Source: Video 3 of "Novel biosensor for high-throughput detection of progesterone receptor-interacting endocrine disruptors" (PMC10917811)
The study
The authors build a cell line (derived from Hepa1 mouse hepatoma cells) to screen chemicals and river water for compounds that bind the progesterone receptor (PR). The cells express GFP-GR-PR, the N-terminal part of the glucocorticoid receptor fused to the ligand-binding domain of PR, and mCherry-NF1, a constitutive nuclear marker used to segment nuclei.

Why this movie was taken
To follow the receptor in live cells given 100 nM RU-486 (mifepristone), a known PR antagonist; companion movies use progesterone or vehicle. Single panel, two channels overlaid: GFP-GR-PR green, mCherry-NF1 orange; overlap looks yellow to white. Single-plane confocal images, stated as every 10 min for 2 h at 37 °C; the file has 72 frames, more than that implies, so frame timing is uncertain. No clock or scale bar.

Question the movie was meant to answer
Does the distribution of GFP-GR-PR between cytoplasm and nucleus change during RU-486 treatment, and if so when, how far and in which cells?

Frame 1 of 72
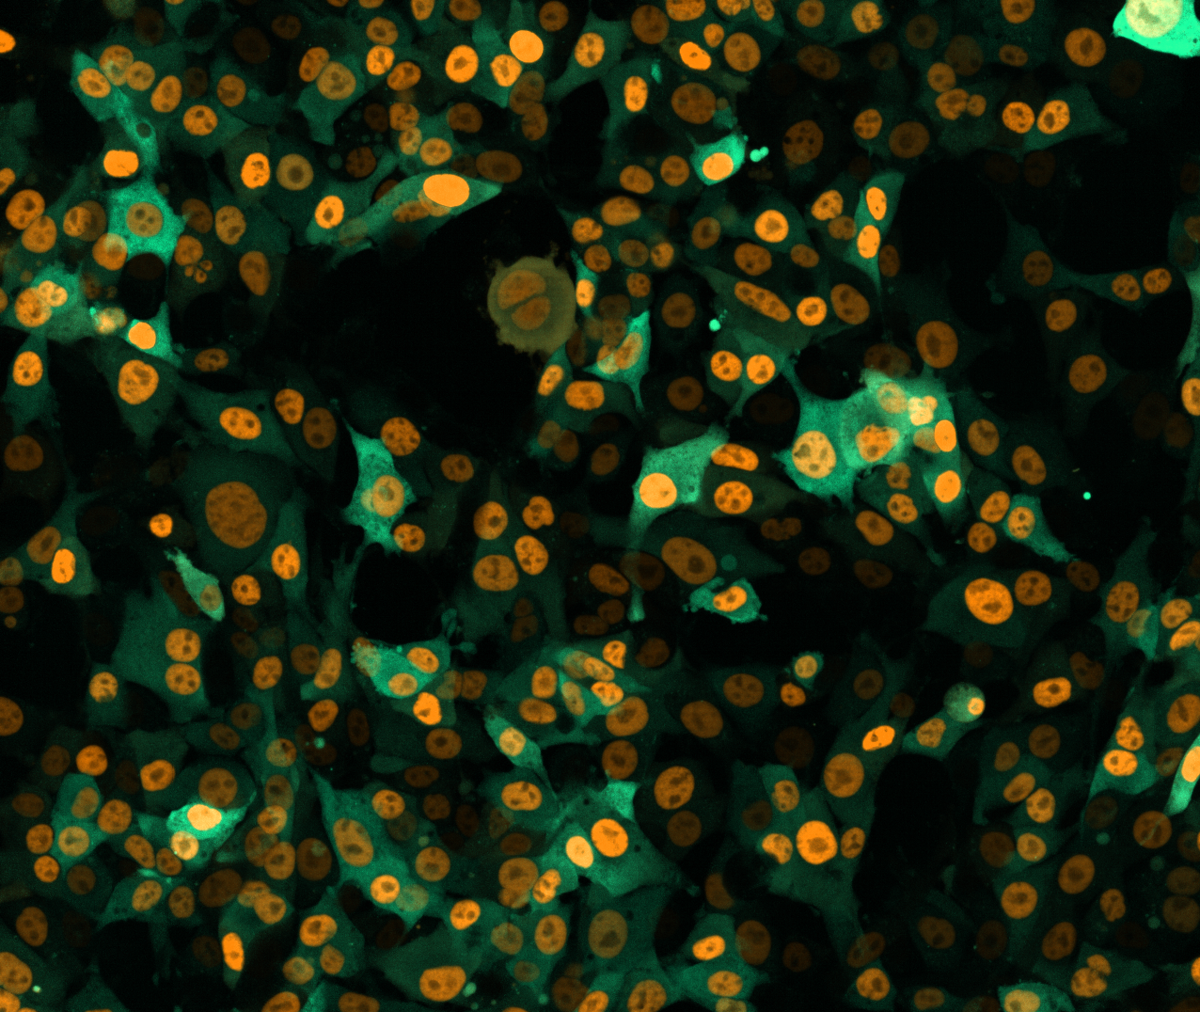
These Hepa1-derived mouse hepatoma cells carry a chimeric receptor, GFP-GR-PR, whose PR ligand-binding domain senses hormone while its GR-derived N-terminal part probably favours a cytoplasmic resting state. In other work, unliganded GR is held in the cytoplasm by Hsp90-based chaperone complexes; ligand binding remodels the complex, and importins carry the receptor through nuclear pores. RU-486 is a PR antagonist, but antagonism concerns transcription: it still occupies the ligand pocket, so it could drive import. The movie tests whether it does.

At this first frame the receptor is mainly cytoplasmic. GFP fills the cell bodies and processes, while most nuclei show mCherry-NF1 with little obvious GFP; the dark holes within them are probably nucleoli, which exclude NF1. The strongest expressers, including several in the close-up, have paler nuclei where the two signals overlap, suggesting some nuclear receptor already, though out-of-focus cytoplasm could contribute. Receptor level varies widely, and many cells have almost none, so the response will be readable only in a subset. NF1 level varies too. One rounded, ragged-edged cell with two closely apposed nuclei has both signals throughout its cytoplasm; it is probably unhealthy or autofluorescent and a poor reporter of translocation.

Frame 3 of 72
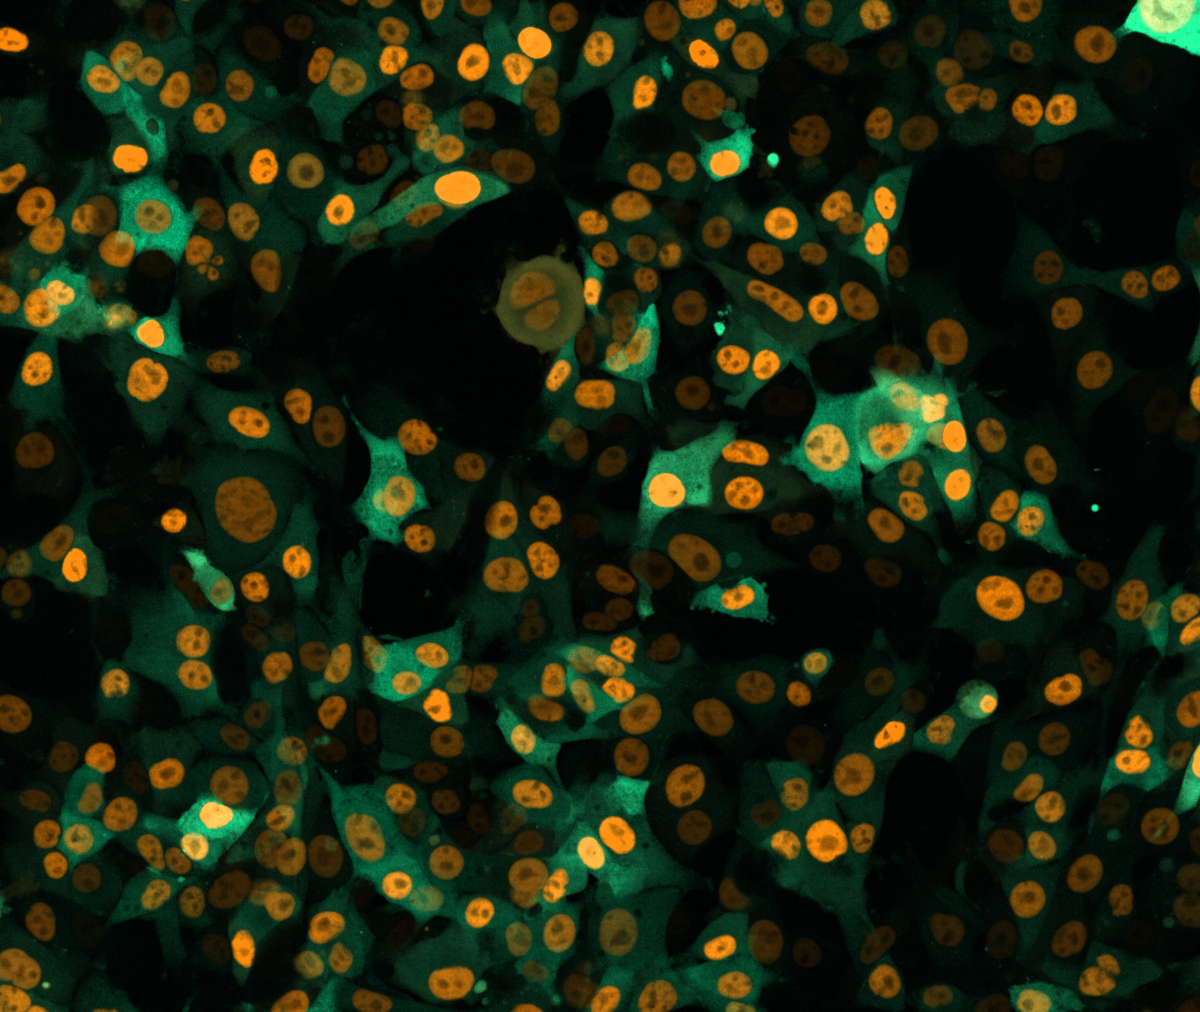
GFP-GR-PR has not visibly redistributed: strong expressers still hold most of their receptor in the cytoplasm, and moderate expressers still show NF1-marked nuclei without a clear GFP gain. The few pale, double-positive nuclei, such as those in the bright pair in the close-up, were already pale at the start, so they are not evidence of new import.

In other work, agonist-bound GR enters nuclei within roughly 10 to 30 minutes. The uncertain frame timing, and the unknown moment of RU-486 addition, mean this lack of change cannot yet separate a slow response from no response; drug entry, pocket binding and chaperone remodelling may simply be incomplete.

The cells are nonetheless active. A strong expresser bordering a cell-free gap has lost its ruffled margin and now holds a smoother, pointed edge along the gap, probably through actin-driven remodelling, though a small focus shift could contribute. The rounded binucleate cell has also lost much of its ragged outline.

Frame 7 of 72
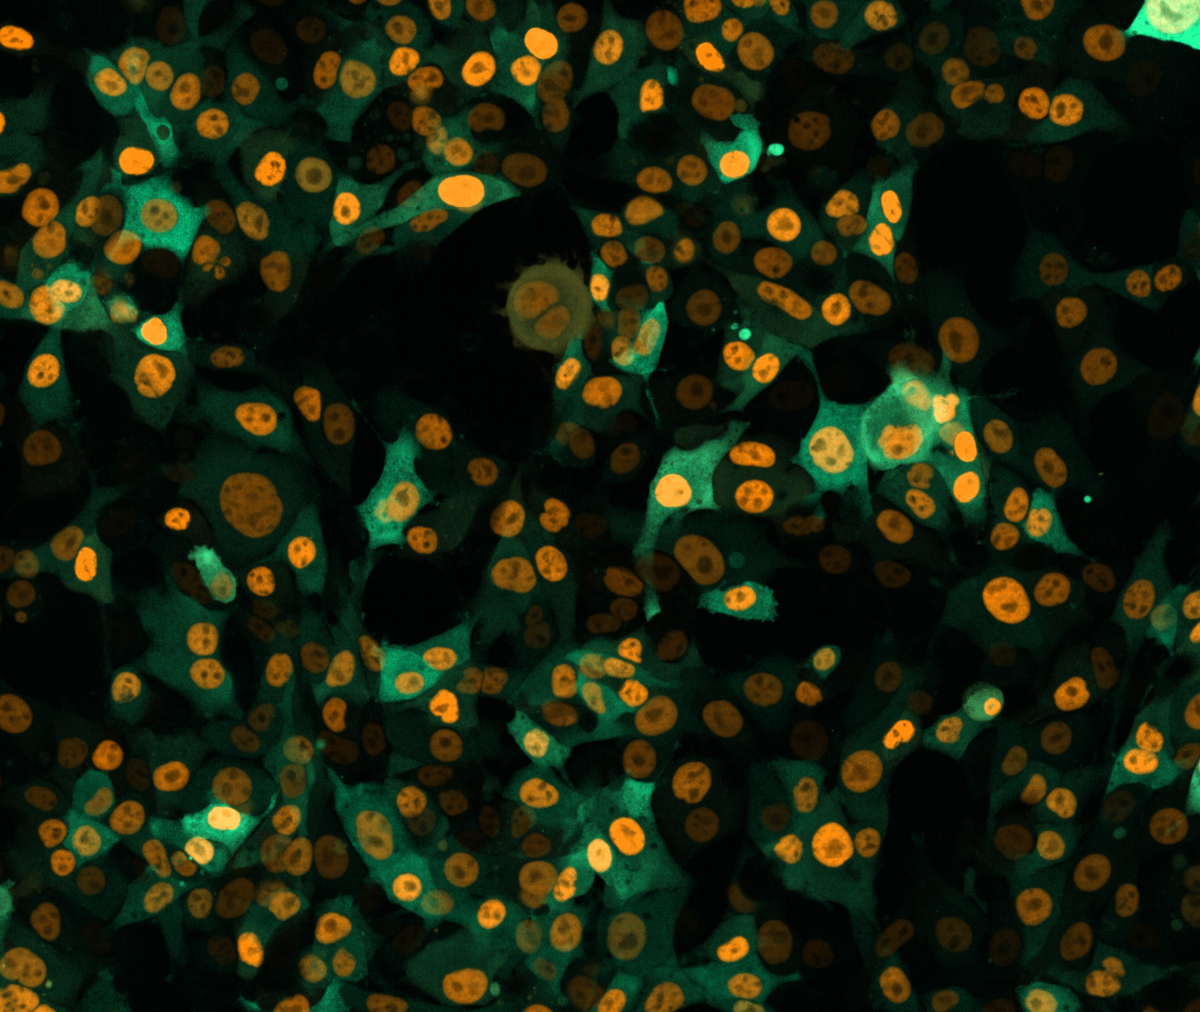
GFP-GR-PR is still held mainly in the cytoplasm. Moderate expressers keep NF1-marked nuclei with no clear GFP gain, and the typical expresser's nuclear-to-cytoplasmic ratio has barely moved, at about 0.63. The strong expresser with the long trailing process is an early exception: its ratio has risen from about 0.85 to 1.0, so its nucleus no longer looks darker than its cytoplasm. RU-486 may be starting to release receptor there, while most cells have not yet responded enough to show. A small thickness or focus change could still mimic so slight a gain in one cell.

Cell shape is changing faster than receptor location. The strong expresser with the large pale nucleus has drawn its margin into smooth, concave edges around a widening, rounded gap, while a thin arm still reaches a neighbour. Concave edges strung between attachments suggest actomyosin tension, a common behaviour of adherent cells that need not reflect the drug.

The rounded binucleate cell is ragged again, so its earlier smoothing was temporary. Repeated surface blebbing would fit a stressed or dying cell, though this remains a guess.

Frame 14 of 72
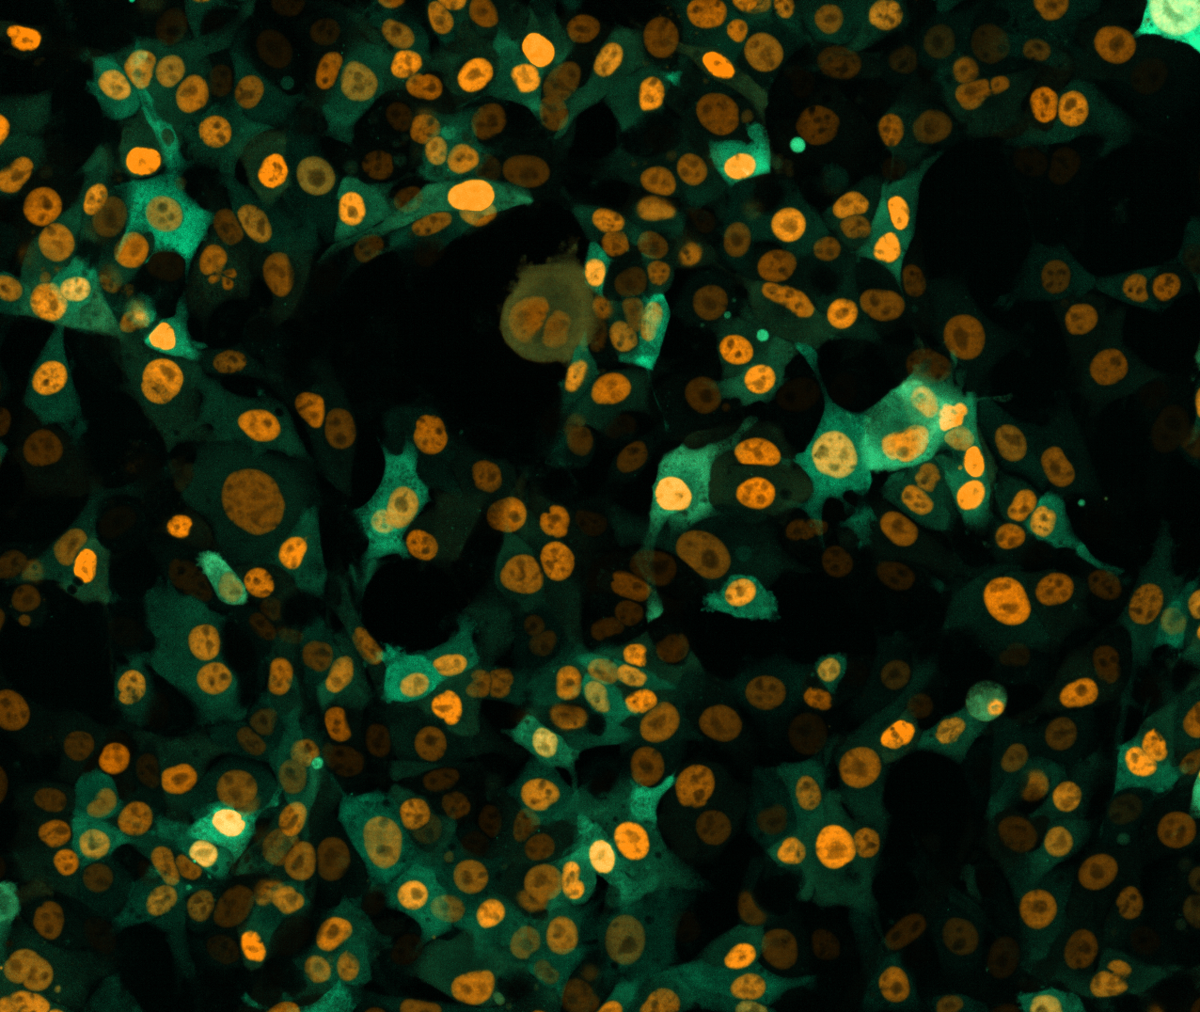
GFP-GR-PR has begun to enter nuclei, slowly and in many cells at once. The typical expresser's nuclear-to-cytoplasmic ratio has climbed from about 0.6 to 0.7, and about one expresser in five now has more receptor signal in the nucleus than around it. The strong expresser with the trailing process leads, with a ratio near 1.4 and nucleoli standing out as dark holes in GFP, while the large-nucleus expresser has reached about 0.9 and the star-shaped cell only about 0.5. Most receptor is still cytoplasmic. A gradual start like this would fit ligand-occupied receptor being released from chaperones little by little, with import only slightly exceeding export; that mechanism is a guess.

Cell edges keep remodelling. The slender expresser beside the rounded binucleate cell has pulled in its thin tail, and the strong expresser below has thinned its trailing process, probably by releasing adhesions and contracting.

The binucleate cell has become lopsided: its gap-facing edge is smooth, while ragged projections remain at its top. That one-sided activity fits ruffling or attempted spreading as well as blebbing, so my earlier suggestion of dying is less secure.

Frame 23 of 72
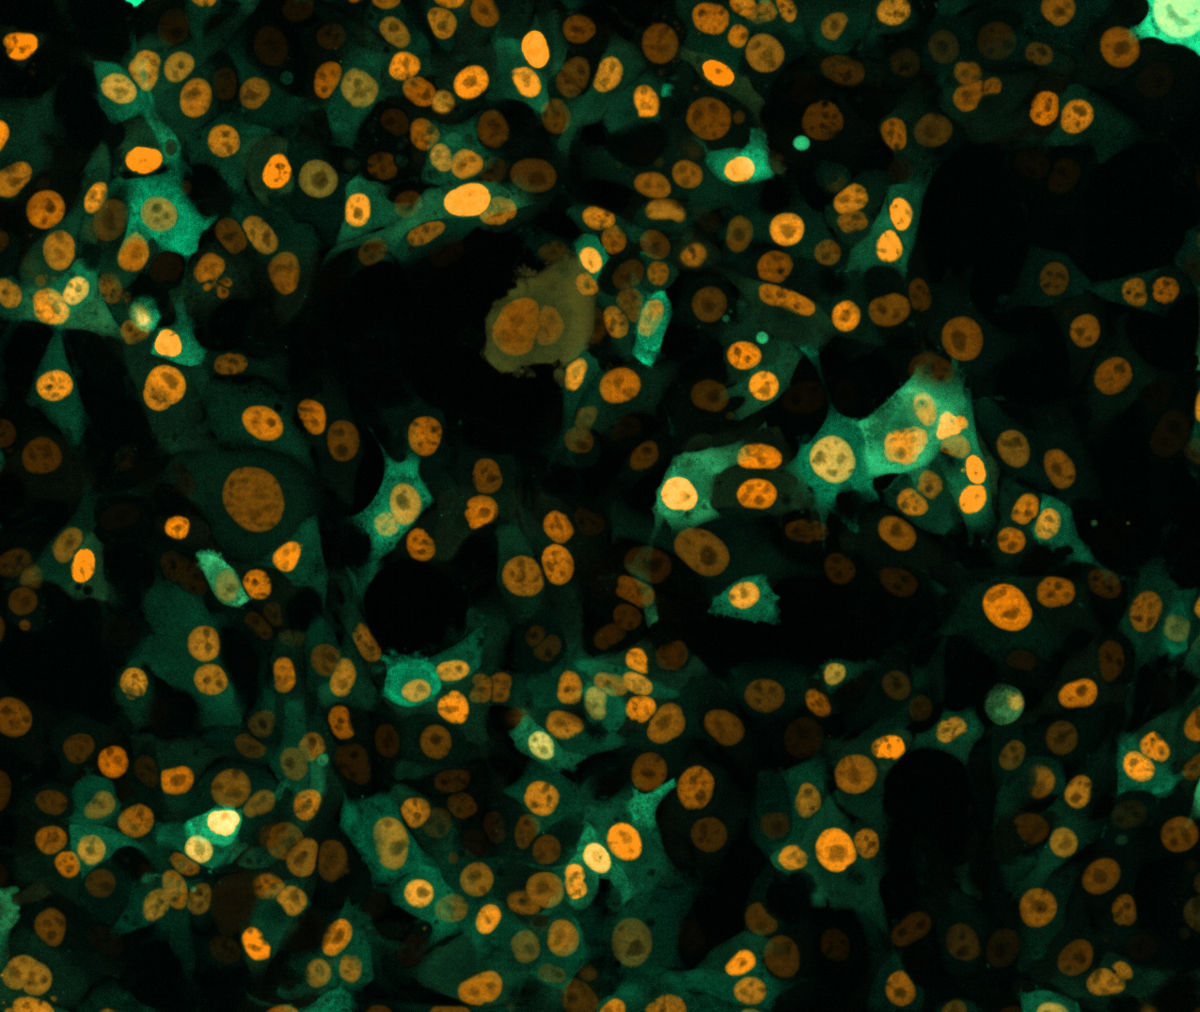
GFP-GR-PR keeps moving into nuclei, so the slight paling seen earlier is building up. The typical expresser's nuclear-to-cytoplasmic ratio has reached about 0.85, and roughly three in ten expressers now carry more receptor signal in the nucleus than around it. The large-nucleus expresser has passed even distribution (about 1.1), its nucleus brightening while its cytoplasm dims, as expected when receptor changes compartment. The star-shaped expresser lags at about 0.6. The cytoplasm remains bright almost everywhere, so import is partial, probably because RU-486 releases the receptor inefficiently or because export returns much of it.

Low in the field, a very dim NF1-marked nucleus has just lost its outline, its NF1 spreading through the whole cell. The nucleus was intact two frames earlier, so the envelope probably broke down at mitotic entry.

The binucleate cell has advanced into the cell-free gap, its nuclei shifting with it, and has changed from rounded to broad and angular with a ragged outer margin. This sustained, directional spreading, with NF1 retained in intact nuclei, argues against my earlier dying-cell reading and probably reflects actin-driven protrusion. Nearby, the strong expresser has pulled in much of its long trailing process, consistent with adhesion release and contraction.

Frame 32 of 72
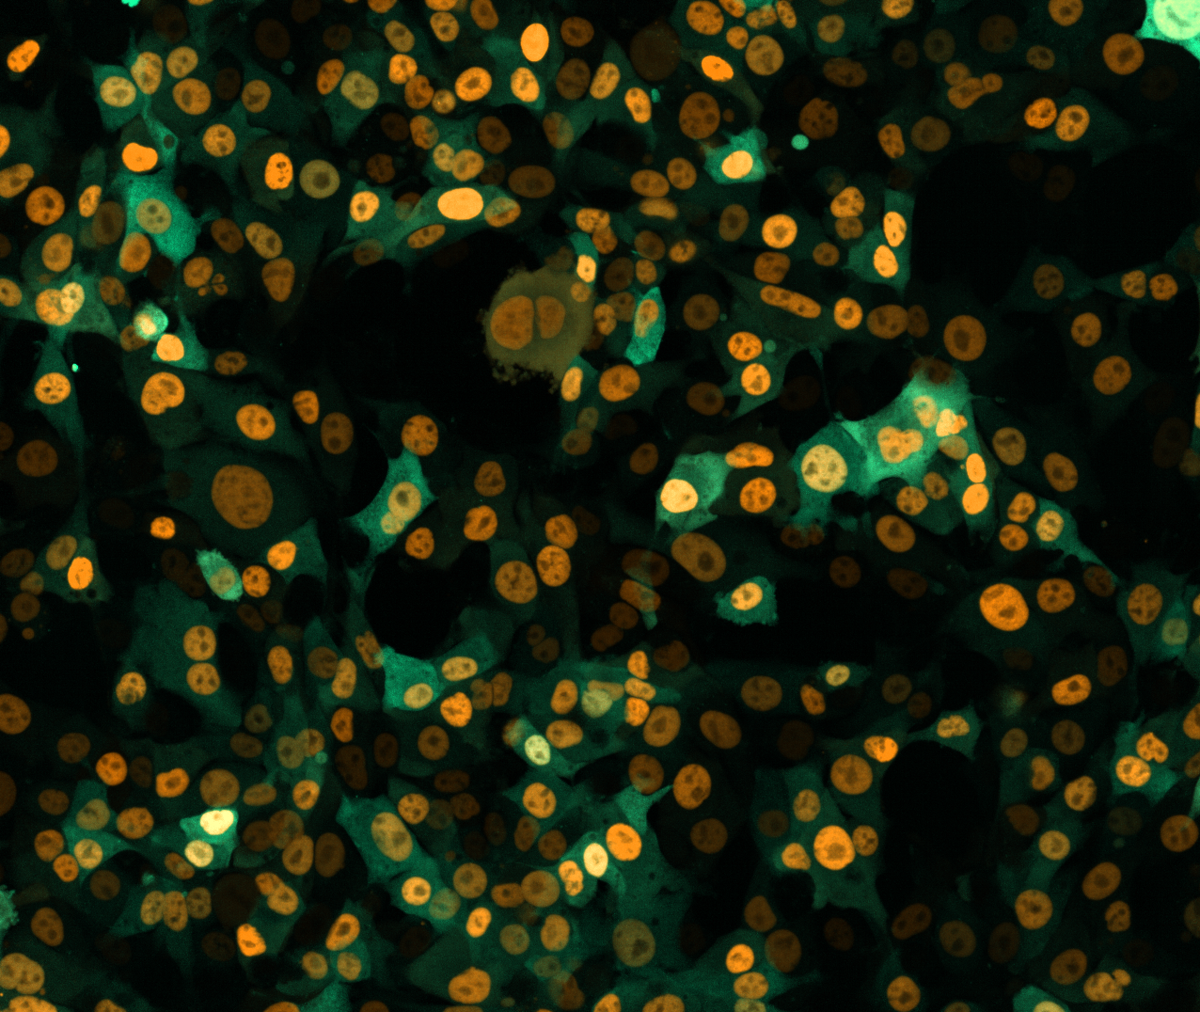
GFP-GR-PR in the typical expresser is now spread about evenly between nucleus and cytoplasm, with a ratio close to 1 against 0.6 at the start. Nearly half the expressers have a receptor-richer nucleus. The large-nucleus expresser has reached about 1.5, and its nucleoli are clear dark holes in nuclear GFP. RU-486 treatment is therefore accompanied by steady, incomplete import, while many moderate expressers still look NF1-dominated because their receptor level is low.

Cells are also entering mitosis. Near the upper edge, a weak expresser dispersed its NF1 within one frame (frame 30) and has become a smooth disc, which fits nuclear envelope breakdown and mitotic rounding. The dim cell low in the field whose NF1 dispersed earlier now holds a bar that excludes NF1, most likely its aligned chromosomes.

The binucleate cell has stopped advancing and become rounder, with small knobs and projections around its gap-facing edge; its margin seems to alternate between protrusion and retraction, and blebbing is possible again. Its nuclei lie side by side, intact and still poor in GFP.

The star-shaped expresser has drawn in its points and become smoother, probably by releasing adhesions and contracting. Its ratio has risen to about 0.7, so import there continues but lags.

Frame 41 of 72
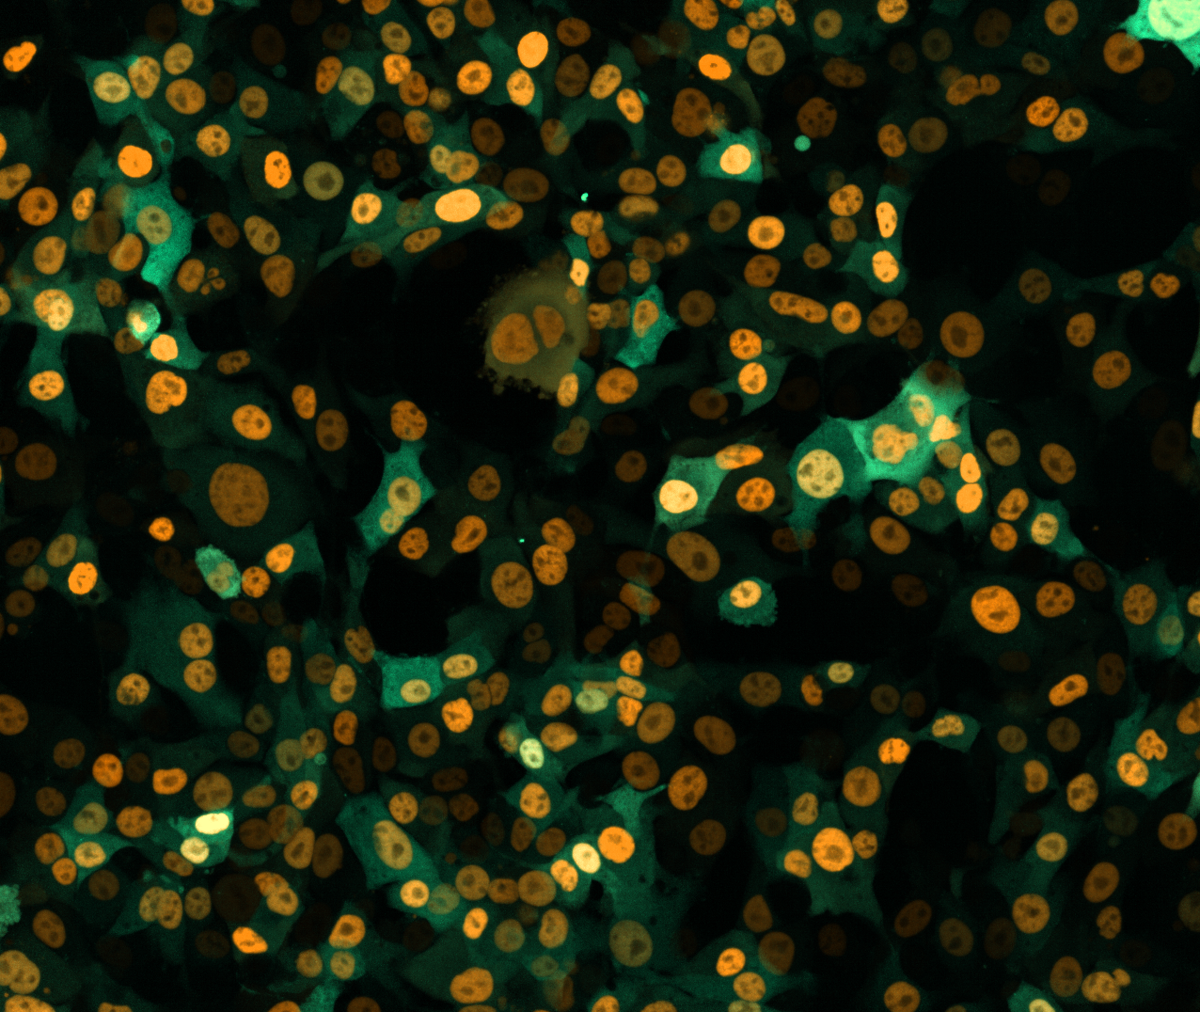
GFP-GR-PR is now nuclear-biased in most expressers: about two thirds have more receptor signal in the nucleus than around it, and the typical ratio is about 1.1. The large-nucleus expresser shows why this is import rather than thinning: since the start its nuclear GFP has risen by about a quarter while its cytoplasmic GFP has fallen by about 40%, making its border with the bright neighbour clearer. The shift is gradual and uneven, not synchronous.

The slender expresser beside the binucleate cell is a laggard. It has changed from a smooth oval to an angular shape with pointed corners, probably by extending actin-driven protrusions, yet its nucleus holds only about a third of the GFP level of its cytoplasm.

Near the upper edge, the rounded cell with dispersed NF1 has cleaved into two rounded daughters, 10 to 11 frames after its envelope broke down, so that dispersal was mitosis. The dim cell low in the field still holds its NF1-excluding bar in mid-cell, like a metaphase plate.

The binucleate cell stays in place, but its lower margin now carries rounded, bead-like knobs, which favour blebbing over ruffling there. Its two nuclei remain intact as they shift and tilt, so death is still not shown.

